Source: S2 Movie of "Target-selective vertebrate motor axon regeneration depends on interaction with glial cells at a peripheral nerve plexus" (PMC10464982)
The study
The authors cut the motor nerves of the pectoral fin with a laser in larval zebrafish (about 5 days old), then image the axons in the living, anaesthetised fish. The fin has two opposing muscles, abductor and adductor; motor axons pass through a dorsal plexus at the fin base before entering them.

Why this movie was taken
To follow two labelled axon populations over time in one fin after all its motor nerves were cut. zCrest:GFP (green) marks motor axons that project to the abductor muscle before injury; Tubb:dsRed (magenta) marks all axons. Axons with both labels look white in the merge. Title cards with schematics are included. The first part shows the adductor muscle, the second the abductor muscle of the same fin. In the abductor part the panels are GFP alone (left, grey), merge (middle) and dsRed alone (right); the adductor part is probably laid out the same way. Spinning disk confocal, 60x, starting 10 h post transection, 15 min per frame. Scale bar 25 µm.

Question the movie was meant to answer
How do the two labelled axon populations behave over time on each muscle after nerve transection?

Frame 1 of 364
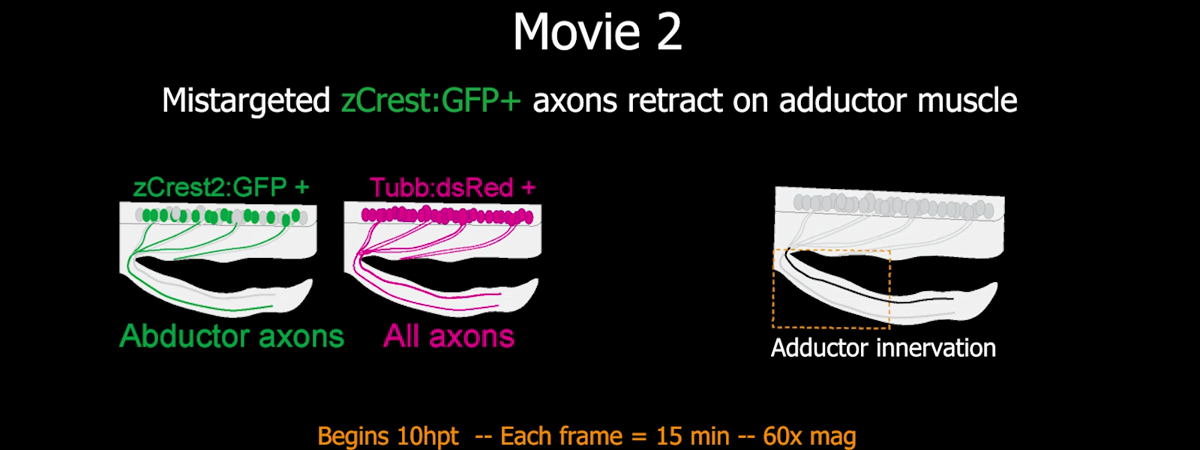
Pectoral fin motor neurons have their cell bodies in a row along the spinal cord, drawn here sending axons through several nerves that converge at the fin base. There, in the dorsal plexus, the axons sort between two opposing muscles, so that the neurons driving the abductor stay separate from those driving the adductor.

Cutting every nerve makes regrowing axons repeat that choice in a mature fin. The two labels test how well they do it. Tubb:dsRed marks all axons, while zCrest:GFP marks only axons that served the abductor before injury, so a GFP-positive axon on the adductor has probably entered the wrong muscle. An adductor axon that has regrown correctly should carry dsRed alone.

No living tissue is visible yet, because this is a title card. It places the first recording over the proximal adductor innervation, starting 10 hours after transection. In larval zebrafish, severed distal axons usually fragment within about a day, so regrowing axons may share the fin with debris from the old ones.

The card says that mistargeted axons retract, which the recording still has to show. Retraction should shorten a process from its tip in both channels; fragmentation in place would suggest degeneration, and loss of GFP alone would suggest reporter dimming.

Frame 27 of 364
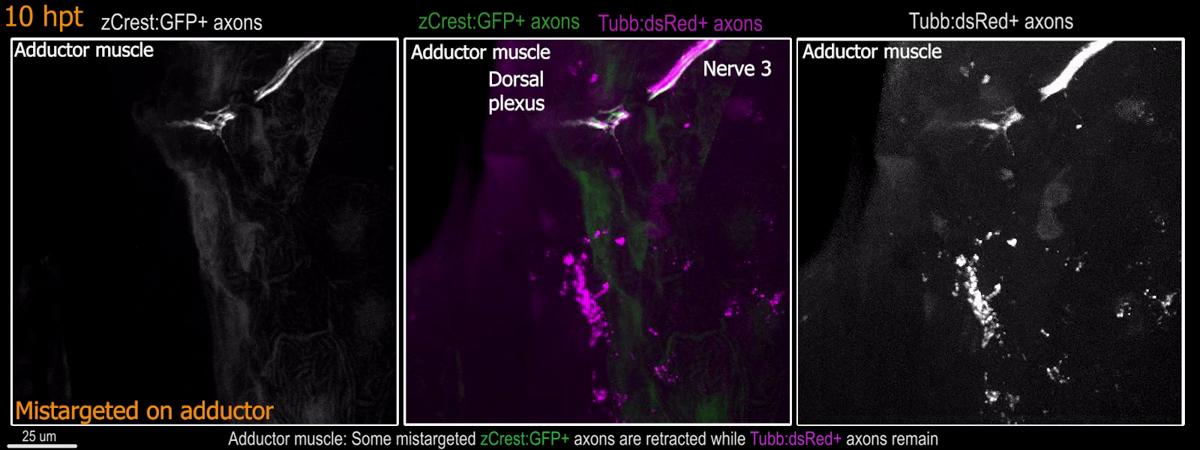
At 10 hours after transection, the adductor has lost its old innervation and regrowth has only reached the fin base. The severed axons on the muscle have broken into a trail of dsRed beads, as expected of Wallerian degeneration. The beads show little GFP, which fits former adductor axons, although dsRed also outlasts GFP inside acidic phagocytic compartments, so debris alone cannot prove identity.

Nerve 3 ends in a thick, continuous stump that carries dsRed throughout and GFP in part, so it probably bundles abductor and adductor axons. Beyond a gap in visible label, a small branched cluster in the dorsal plexus carries both markers and sends a fine process toward the muscle. These are probably the first regrowing axons, at least some of them from abductor neurons, probing the choice point. None has yet formed a continuous path along the adductor, so mistargeting and retraction remain to be seen. The broad, faint GFP along the fin lacks axon shape and is probably muscle or other tissue background.

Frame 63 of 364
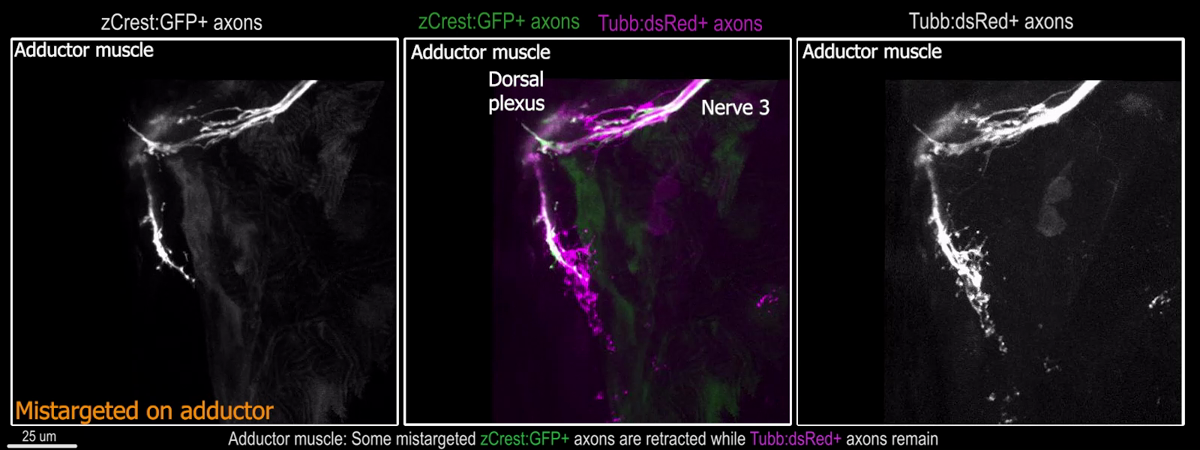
Regrowing axons have crossed the dorsal plexus and entered the adductor, and some are apparently on the wrong muscle. Nerve 3 first became continuous with the double-labelled cluster, then splayed into several strands. Growing tips reached the plexus's far edge and turned sharply along the fin base. The fine process seen earlier did not become the route.

At about 3 hours into the recording, the leading double-labelled process forked roughly 25 µm beyond the plexus. One arm entered the adductor. The other points away from this muscle and shows only as a short spur, so it may be heading toward the other muscle at a different depth; the fork could be where axons choose. The adductor arm has since become a continuous double-labelled axon or bundle reaching roughly 50 µm from the plexus, so former abductor neurons are among the early arrivals. Spiky branches carrying dsRed alone now surround its end, probably adductor axons arriving too, although old beads overlap there.

The new axons meet and follow the debris trail. They may be using Schwann cells or matrix left along the old path, which would guide growth without ensuring the correct muscle identity. Much scattered debris has cleared, probably by phagocytosis. The mistargeted axon is still advancing, with no sustained retraction.

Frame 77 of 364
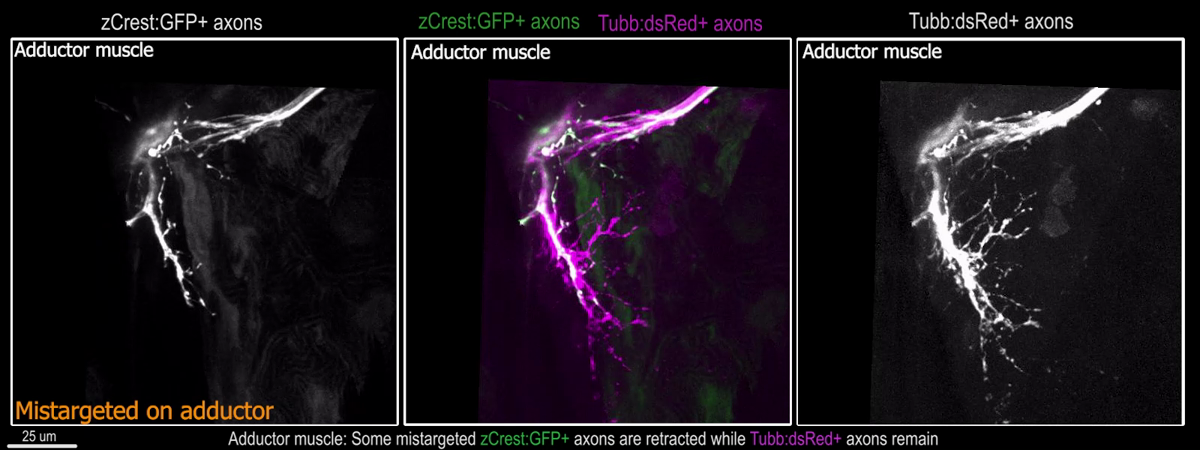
The dsRed-only axons have begun spreading over the adductor, while the mistargeted GFP-positive axon makes slower headway. At about 6 hours of recording, the short spikes beside the bundle have become branches reaching roughly 25–30 µm into the muscle and forking at their tips. Their growth confirms that they are living axons rather than old debris, and their lack of GFP fits returning adductor axons.

The double-labelled axon persists, its tip about 15 µm farther on. The spur at the fork persists and thickens, still pointing away from this muscle and carrying strong GFP, so more former abductor axons have probably taken that arm. Thin, beaded double-labelled processes now also run down from the dorsal plexus, so others are probably testing this muscle. Some probes fail early: one extending past the plexus ended in a bulb and then disappeared within about an hour, consistent with local retraction or pruning. The main mistargeted axon shows no sustained retraction. The two populations may differ in how readily this muscle supports branching, but arrival time could also explain it.

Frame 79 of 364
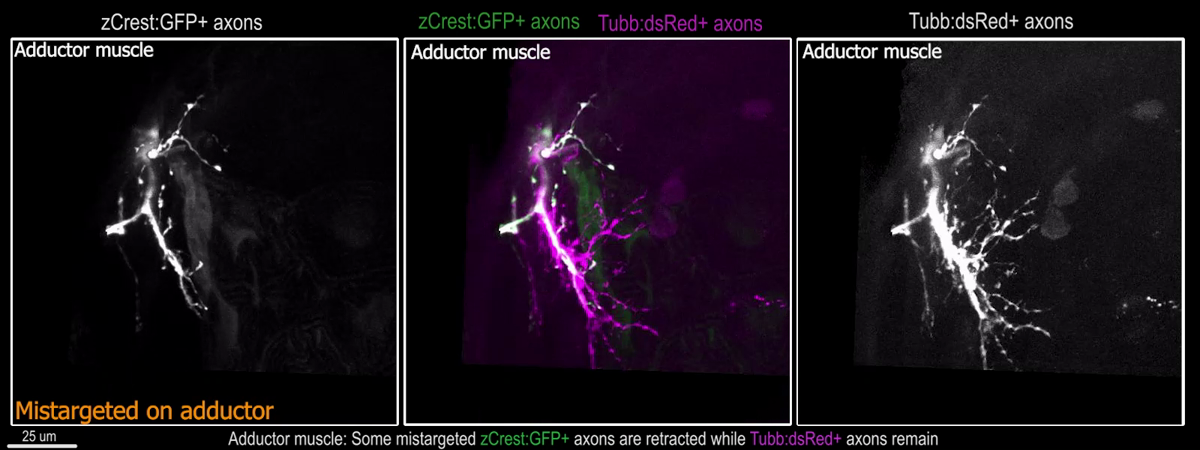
The regrown axons stay intact on the adductor over roughly 15 minutes, and nothing has retracted. Nerve 3 drops out of view in both channels, but this almost certainly reflects a shift in the imaged volume: the axons beyond it remain continuous, without the beading or fragmentation that losing their supply would eventually cause.

The mistargeted GFP-positive axon holds its tip in place. The spur at the fork now shows about 15 µm of its length and ends bluntly, thick and carrying both markers. It gained this length in the same step as the depth shift, so it is probably a bundle passing out of this muscle's depth, perhaps toward the abductor, rather than a growth cone exploring the adductor. A faint beaded process tens of micrometres long that starts near its end is probably revealed by the new depth too. The same caution applies to the forked, double-labelled processes at the dorsal plexus, whose swollen ends suggest searching or stalled tips.

The dsRed-only arbor keeps its main forks and looks fuller distally, so these axons are at least being maintained on the muscle.

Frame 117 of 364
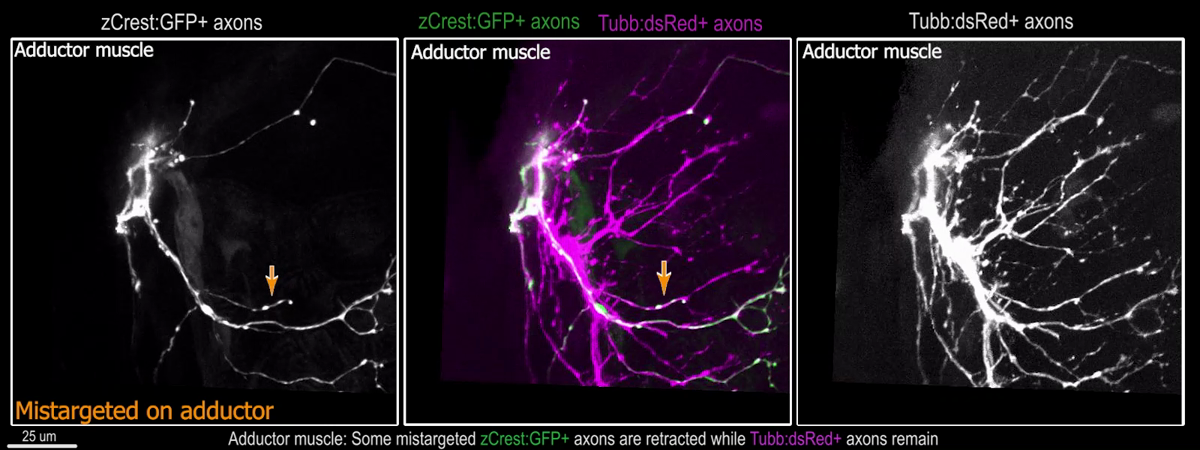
The adductor now carries a broad fan of regrown axons, and one mistargeted axon branch on it has begun to withdraw. Several GFP-positive axons first advanced quickly: tips from the main bundle and dorsal plexus grew many tens of micrometres in a few hours, some beyond the imaged area. This weakens my earlier suggestion that the muscle supports former abductor axons poorly; it allows them to grow far.

The arrowed double-labelled branch then stopped advancing, formed a swollen tip and shortened, probably by 10–20 µm. It remains attached to its parent, which fits local retraction better than Wallerian fragmentation. A dsRed-only process still runs past its tip, so the path itself remains usable and the withdrawal appears selective for that branch. Missing adhesion or synaptic stabilisation could cause it, but neither is visible here.

Other GFP-positive branches persist, so correction is so far partial. Meanwhile, dsRed-only branches lengthen and their trunks thicken, probably as later axons join pioneers.

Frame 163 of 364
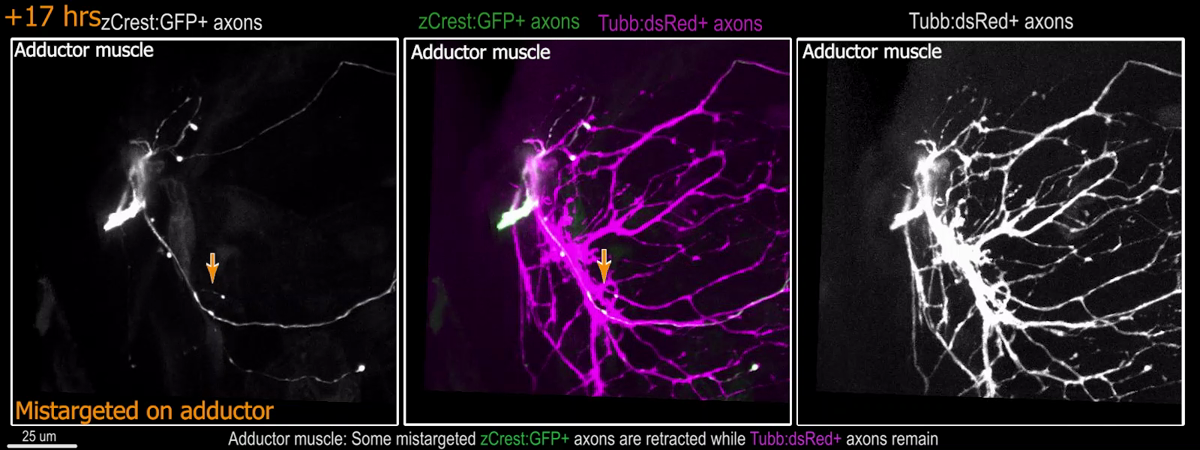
Over about six hours, mistargeted axons have been trimmed back while the dsRed-only axons consolidate their hold on the adductor. The arrowed branch gathers into a bulb that carries both markers, retreats by most of its lost length in the first hour, then creeps while the bulb shrinks, until roughly 10 µm remains beside its parent. That is roughly 20–25 µm of shortening. GFP also fades along the surviving shaft, so some reporter dimming is likely, but a bright bulb moving toward the parent on a thin thread shows retraction. The lack of a trail of fragments again argues against Wallerian-type breakdown. A dsRed-only process keeps the path the bulb has left.

The correction extends beyond this branch. The main GFP-positive axon has lost a thin side branch low on its shaft and its distal forks, leaving a thin, nearly unbranched process, and a lower axon that had left the field now ends in a bulb within it, probably retracting too. Long GFP-positive axons still persist, so correction remains incomplete.

Meanwhile dsRed-only branches thicken and join into a network. They share the same muscle, so a general failure of support is unlikely; mistargeted axons probably lack matched adhesion or synaptic stabilisation, or lose a competition.

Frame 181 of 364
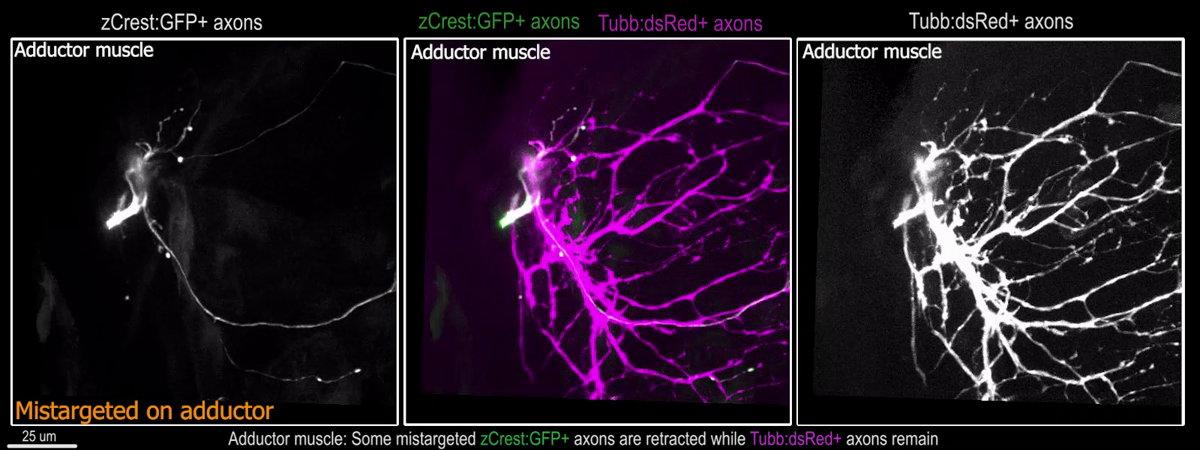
The mistargeted axon has now fully removed its arrowed branch without losing its main shaft. The small double-labelled tip covered most of its last 10 µm in about half an hour, lingered as a dot beside the parent, and was gone by 18.5 hours. The parent stays continuous and is now smooth at the branch point, where a swelling had been, so the neuron has probably resorbed the branch's cytoskeleton and membrane. Correction can therefore act on a single branch, and losing one does not commit the whole axon to withdraw.

Another correction is probably under way near the fin base, where a GFP-positive bead moved roughly 25 µm back toward the fork along a dsRed process, as a retraction bulb would, although moving cargo could look similar. The main GFP-positive shaft and the upper long axon persist. The lower one keeps nearly the same endpoint, but its bulb has shrunk and its shaft is faint and beaded, so it is better called stalled than steadily retracting; whether it is degenerating is unclear.

The dsRed-only axons keep their network right around the vanished branch, and those near the fin base thicken slightly, again suggesting that this loss was selective.

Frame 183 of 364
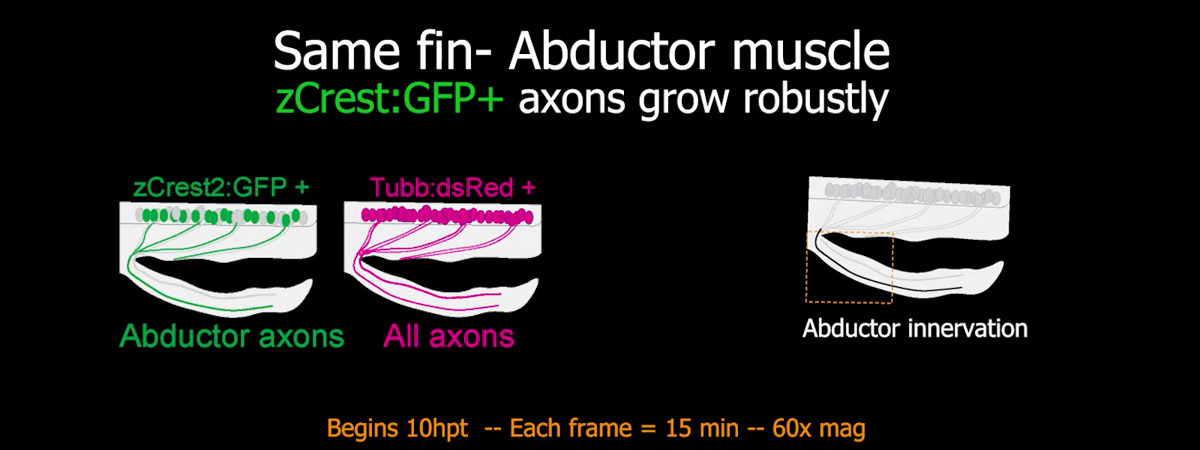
The same fin now provides its own comparison: former abductor axons growing into the muscle they served before injury. No living tissue is visible on this card, which returns to 10 hours after transection, so the abductor events ran alongside those already seen on the adductor. The adductor recording ended with some long GFP-positive axons still in place, so their final fate is unknown.

On the abductor, a GFP-positive, dsRed-positive axon is correctly targeted. If such axons branch and persist here, the withdrawals on the adductor probably reflect a mismatch between axon and muscle, perhaps missing adhesion or synaptic stabilisation. If they also withdraw here, general pruning, weak regrowth or imaging stress becomes more likely. An axon carrying dsRed alone could be a stray adductor axon or an abductor axon that lacks detectable GFP.

The card says GFP-positive axons grow robustly, which the recording still has to show.

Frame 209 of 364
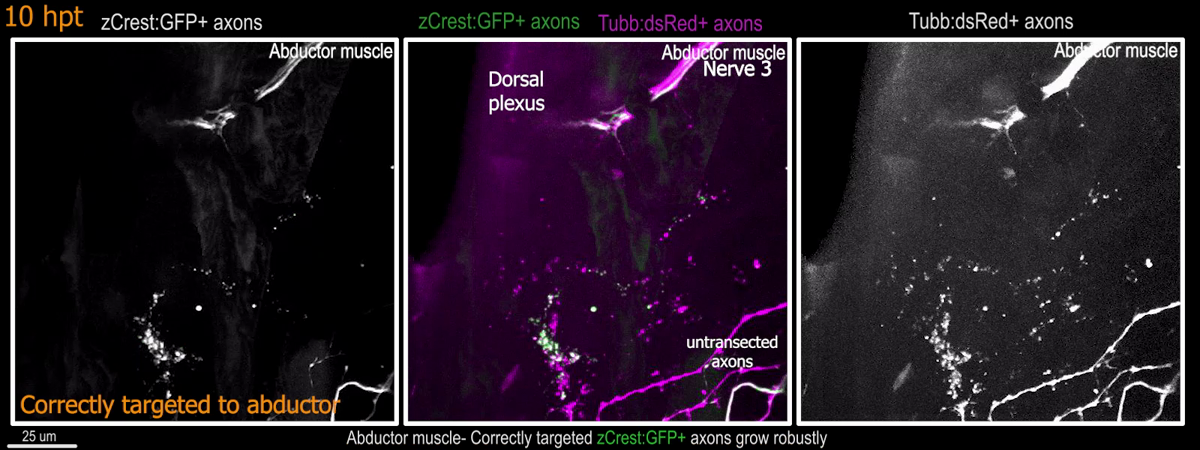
At 10 hours after transection, the abductor too has lost its cut axons, but it is not empty: axons labelled as untransected remain smooth and continuous at the distal side of the view, some with dsRed alone and at least one with GFP too. They show that fragmentation is confined to cut axons, and their branches must not be counted as regrowth.

The severed axons have broken into bead trails and a dense clump. Roughly 40% of this dsRed debris also carries GFP, whereas the adductor's debris carried none that was detectable at the same hour in the same fin. That contrast supports zCrest:GFP as a marker of former abductor axons, and makes quenching in phagocytes an unlikely reason for the adductor's GFP-poor beads. Beads with dsRed alone here could still come from GFP-negative axons or from quenched debris.

The nerve 3 stump and the double-labelled cluster in the dorsal plexus are the same starting point as before, with one fine process leading toward the muscle and no continuous regrown axon on it yet. Robust growth remains to be seen.

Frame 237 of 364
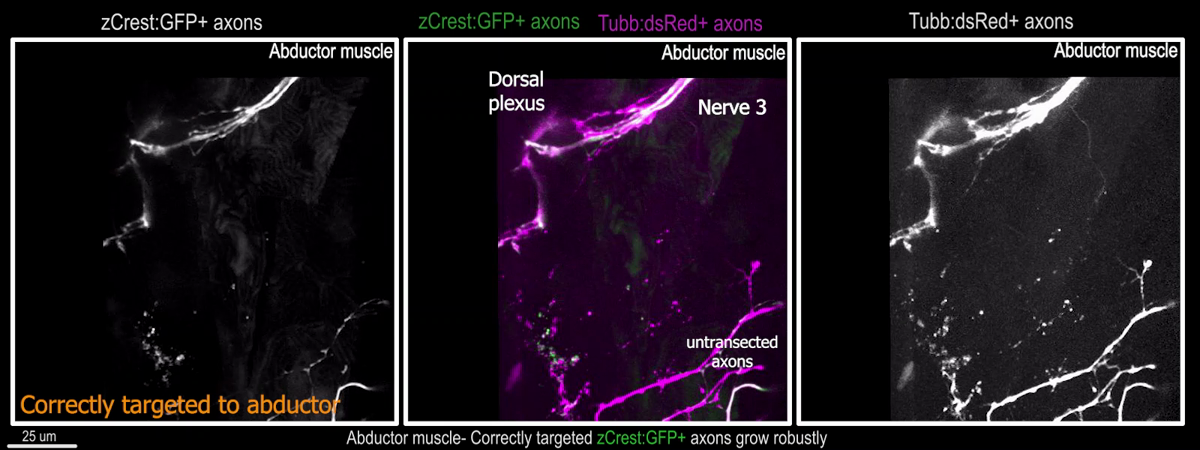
Former abductor axons have re-entered their original muscle by the other arm of the fork already seen from the adductor side. The nerve 3 and plexus events repeat because both recordings share that region: axons bridge the gap within the first hour, and a bulb-tipped process rounds the plexus's far edge and pauses there with fine probes. A double-labelled axon or bundle then runs along the fin base, covering roughly 40 µm in the next hour and a half. Beyond the plexus it turns sharply outward with forked tips and leaves the imaged area. At the same hour and place the adductor recording shows a short spur here and the mistargeted arm leaving the other way. So the two entries divide at one point, probably where axons are sorted, and preference for this muscle is not yet shown.

A thin, apparently dsRed-only process also descends separately from nerve 3, while bead trails thin out, probably through phagocytosis.

The untransected axons extend side branches. One dsRed-only sprout grows roughly 15–18 µm, reaching a dsRed bead that had been sitting there from the start; another, GFP-positive, lengthens nearby. This is probably collateral sprouting toward denervated muscle, so later innervation need not all come from regeneration.

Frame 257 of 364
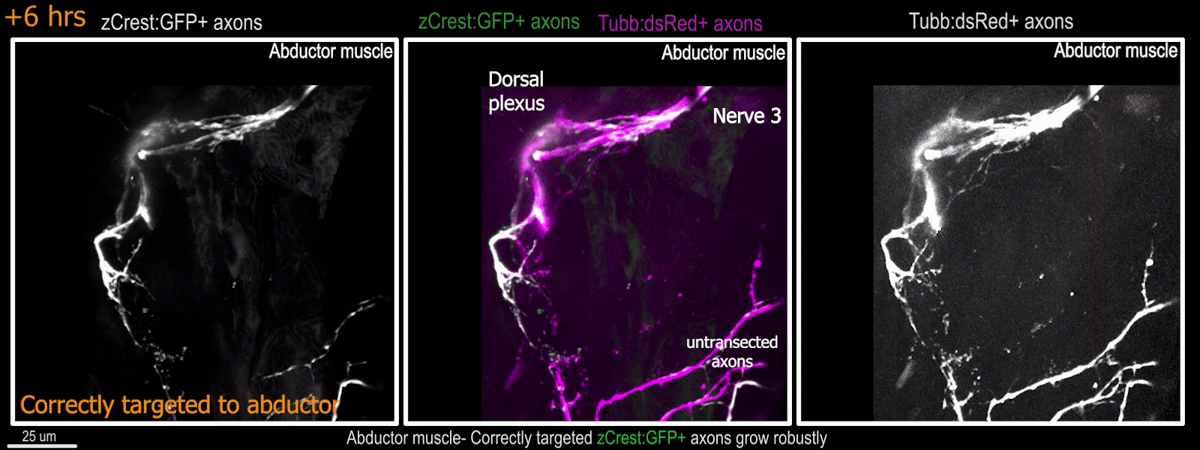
Former abductor axons are now branching on their own muscle, with the fastest growth in the past hour or so. The main double-labelled bundle turned again to run distally along the muscle and forked by about 5 hours. By 6 hours it had fine processes extending roughly 40 µm from that turn and crossing branches that enclose small loops. The beaded ends reach the old debris trail, so the exact tip is uncertain, but the denuded path is probably guiding them.

A second strand has joined the route from the dorsal plexus, suggesting that later axons follow the pioneers. The shared shaft carries strong dsRed as far as the fork, while the arm to this muscle is rich in GFP; a short dsRed-rich wedge marks where the adductor arm leaves. This suggests that sorting is already biased at the fork, though not perfect. The probe that leaves the plexus, swells and disappears is the same one seen from the adductor side, so it says nothing about targeting on this muscle.

Over similar hours the adductor's main GFP-positive axon gained only about 15 µm. This fits better support here, but GFP-positive axons later grew far there too, so persistence will be the stronger test. A thin, mostly dsRed-only process near nerve 3 also lengthens and branches, its identity unclear.

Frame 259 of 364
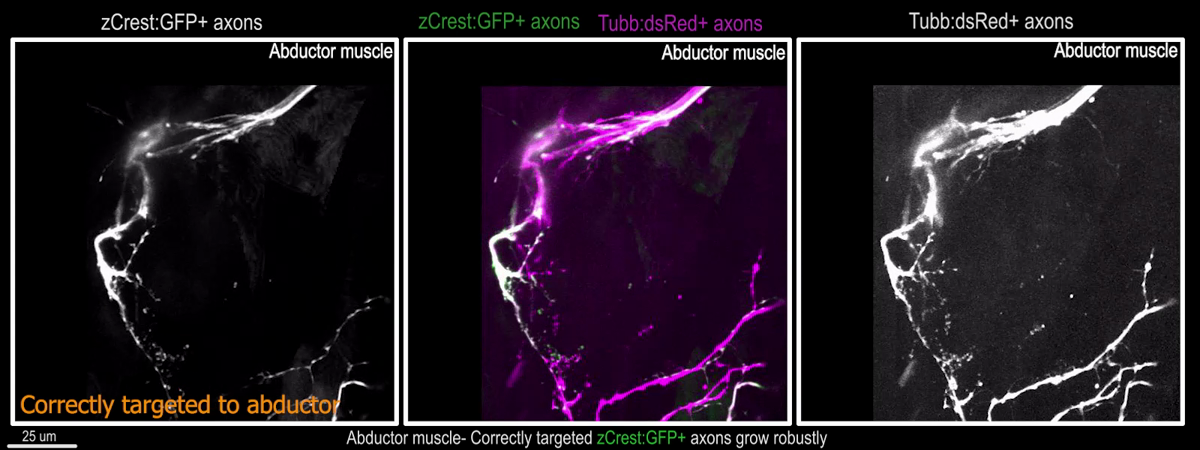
The former abductor axons hold the ground they have just gained on their own muscle, and none withdraws over this short interval. The double-labelled bundle keeps its sharp turn, its crossing branches and its distal reach. Beyond the loops its shaft looks fuller and more continuous where it was partly beaded, probably because axon material is filling the newly extended processes or later axons are joining them. Stability over such a short time is no evidence of lasting support, since mistargeted axons on the adductor also paused before retracting.

The thin, mostly dsRed-only process near nerve 3 has lost much of its visible length. A focus shift is the likelier reason, because the muscle background weakens in the same step and the adductor recording at this hour still shows thin processes around here; a failed probe pulling back remains possible. The sprouts from untransected axons persist with little net growth.

